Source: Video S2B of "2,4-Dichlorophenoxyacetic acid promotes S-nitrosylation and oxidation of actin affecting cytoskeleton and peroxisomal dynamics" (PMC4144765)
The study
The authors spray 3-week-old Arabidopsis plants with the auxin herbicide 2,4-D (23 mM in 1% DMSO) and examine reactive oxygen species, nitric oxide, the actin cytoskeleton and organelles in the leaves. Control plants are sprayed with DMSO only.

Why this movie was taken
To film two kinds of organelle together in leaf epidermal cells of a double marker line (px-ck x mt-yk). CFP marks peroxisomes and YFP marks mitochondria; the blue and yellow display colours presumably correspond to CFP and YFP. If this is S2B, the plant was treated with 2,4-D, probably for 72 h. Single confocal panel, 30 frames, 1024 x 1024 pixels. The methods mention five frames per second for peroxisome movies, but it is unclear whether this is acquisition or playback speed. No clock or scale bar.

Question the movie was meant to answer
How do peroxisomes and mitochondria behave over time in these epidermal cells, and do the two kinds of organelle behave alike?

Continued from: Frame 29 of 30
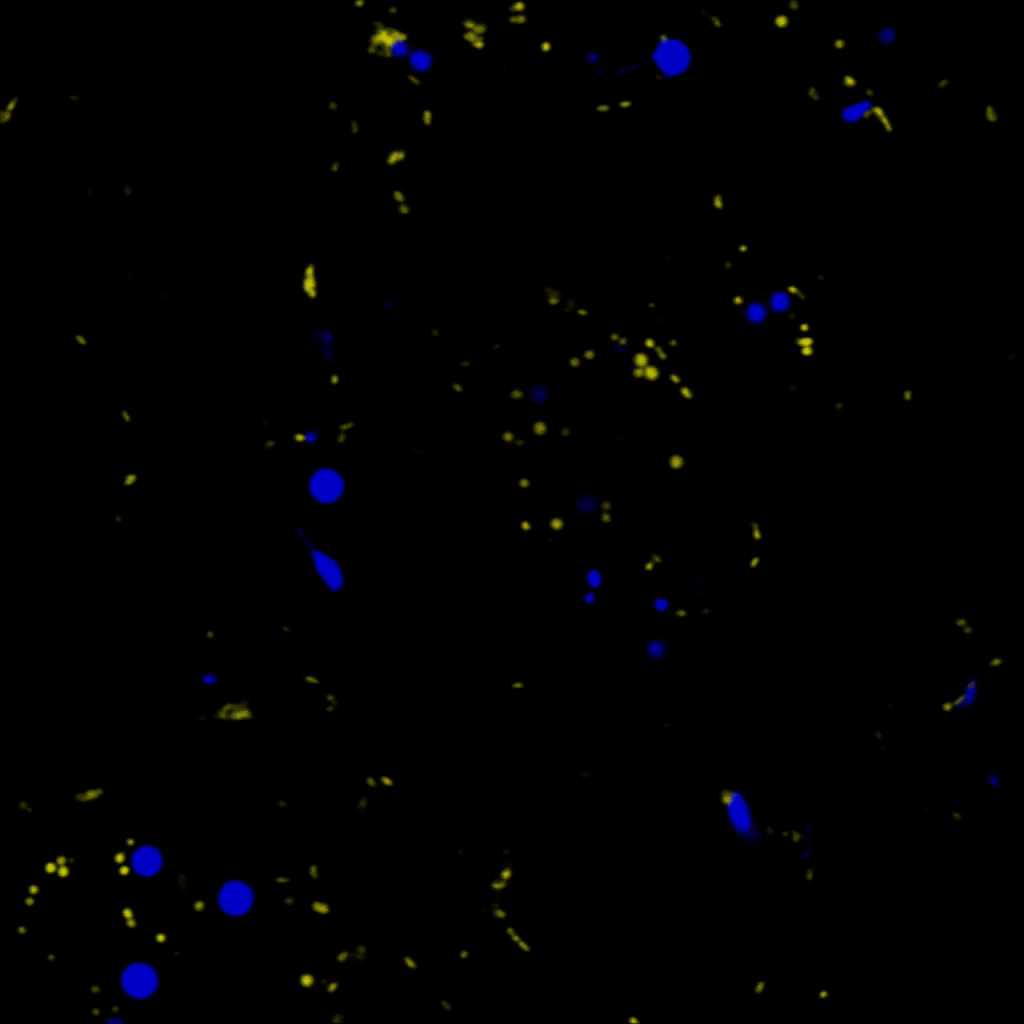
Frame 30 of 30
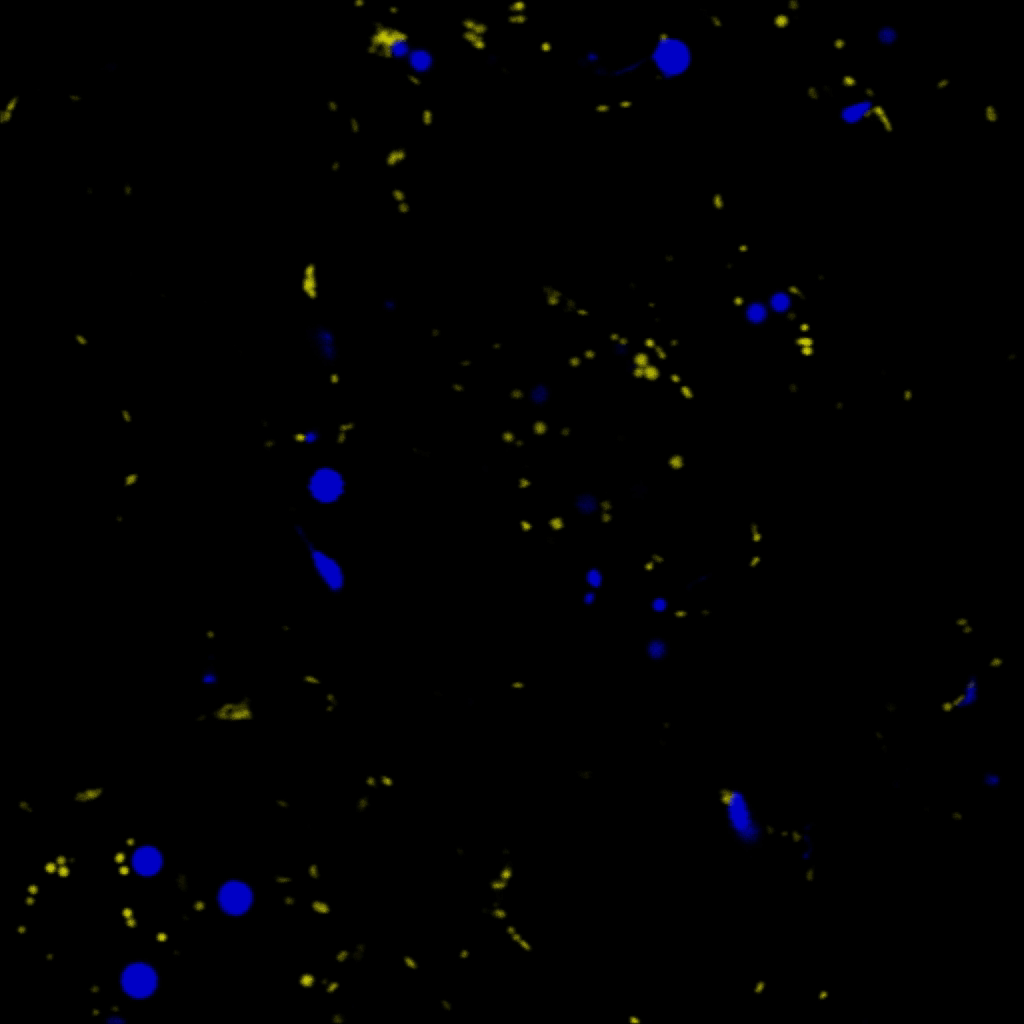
Neither organelle travels over this last single-frame step, so the movie ends with peroxisomes and mitochondria alike still parked. A small central peroxisome shifts by a fraction of its width and its mitochondrial neighbours barely move, which is within the local jostling seen throughout. The teardrop peroxisome keeps its thread, and its body draws in only marginally more.

The thread beside the large peroxisome near the upper cell edge looks slightly more continuous, curving from its surface toward a small, dim peroxisome. That supports a peroxule, but I see no join between the two, and one frame cannot separate extension from a change in depth.

The peroxisome membranes thus remain deformable while both organelles lack sustained runs. Reduced actin–myosin transport, with tethers or slow pulling still shaping peroxisomes, would probably explain this combination. The study's other movie of this marker pair, also 30 frames, makes a collective pause less likely: there, mitochondria stream in long files and several peroxisomes shift or come and go, although others stay parked. That contrast fits 2,4-D treatment in this movie, but the assignment rests on the motion itself, and a single pair of cells or fields cannot prove the cause.

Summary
These epidermal cells keep peroxisomes (CFP) and mitochondria (YFP) in thin cytoplasm, probably around large vacuoles. In healthy leaf epidermis, myosin XI moves both along actin at about 0.8 micrometres per second on average, the fastest several times quicker (PMC13012880). Here neither kind makes a long run in any of the 30 frames. The mitochondrion beside the large round peroxisomes approaches its neighbour by frame 9, then backs away. Mitochondria along one cell edge creep steadily in one direction from frame 1 to 30, the fastest by about 1.4 times its own length.

Peroxisomes stay deformable. The teardrop's stub becomes a clear thread by frame 21, holds, and its body draws in by frames 29–30. The large peroxisome near the upper cell edge shows a thread from about frame 9 that strengthens to frame 30. One mitochondrion near the lower cell edge draws out an arm from about frame 13 that looks separate by frame 25. YFP falls by about 40% while total CFP holds, probably bleaching, depth shift or both. Reduced actin–myosin transport is my best guess, and 2,4-D could cause it.

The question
Largely answered for this movie. In transport the two organelles behave alike: most keep their places and neighbours, with jostling, slow creep and changes in depth. Over 30 frames the area swept by mitochondria is about twice, and by peroxisomes about 1.4 times, the area they occupy at any one moment. In the study's other movie of this marker pair, also 30 frames, these figures are about ten and four and a half: mitochondria stream in files and some peroxisomes travel while others stay parked. The stillness here is therefore probably abnormal and this is probably the herbicide movie, but the files are unlabelled, so that assignment rests on the motion itself. In shape the two differ somewhat: thin tubules and threads appear only on peroxisomes, some from frame 1, whereas mitochondria remain spheres, rods and clumps, with ambiguous joining (frame 17) and separation (frame 25). Frame interval and scale are unconfirmed; five frames per second may be only the playback rate.

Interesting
1. Two peroxisomes carry threads that persist and become clearer (frames 9–30), and other thin tubules are present from frame 1; I found none in the other movie. They may be peroxules, perhaps responding to oxidative stress, with tips held at a distal contact. Moderately sure for the teardrop, less for the other, since depth changes contribute. Test: z-stacks over time with ER and actin markers, with and without hydrogen peroxide scavengers.

2. Mitochondria along one cell edge creep together while organelles elsewhere hold still (frames 1–30). Whole-field drift is therefore unlikely; a slow local flow, a sliding strand or local tissue deformation could carry them. Sure of the motion, unsure of the cause. Test: track them with labelled actin and a wall marker, then add latrunculin B or a myosin inhibitor.

3. Several peroxisome–mitochondrion pairs stay together (frames 1–30). Here shared immobility could explain it, but in the other movie one mitochondrion also stays against a parked peroxisome for all 30 frames while other mitochondria pass by, which favours selective attachment. Tethering could aid metabolite exchange. Moderate to low confidence. Test: measure contact lifetimes in streaming cells, or pull one partner with optical tweezers.

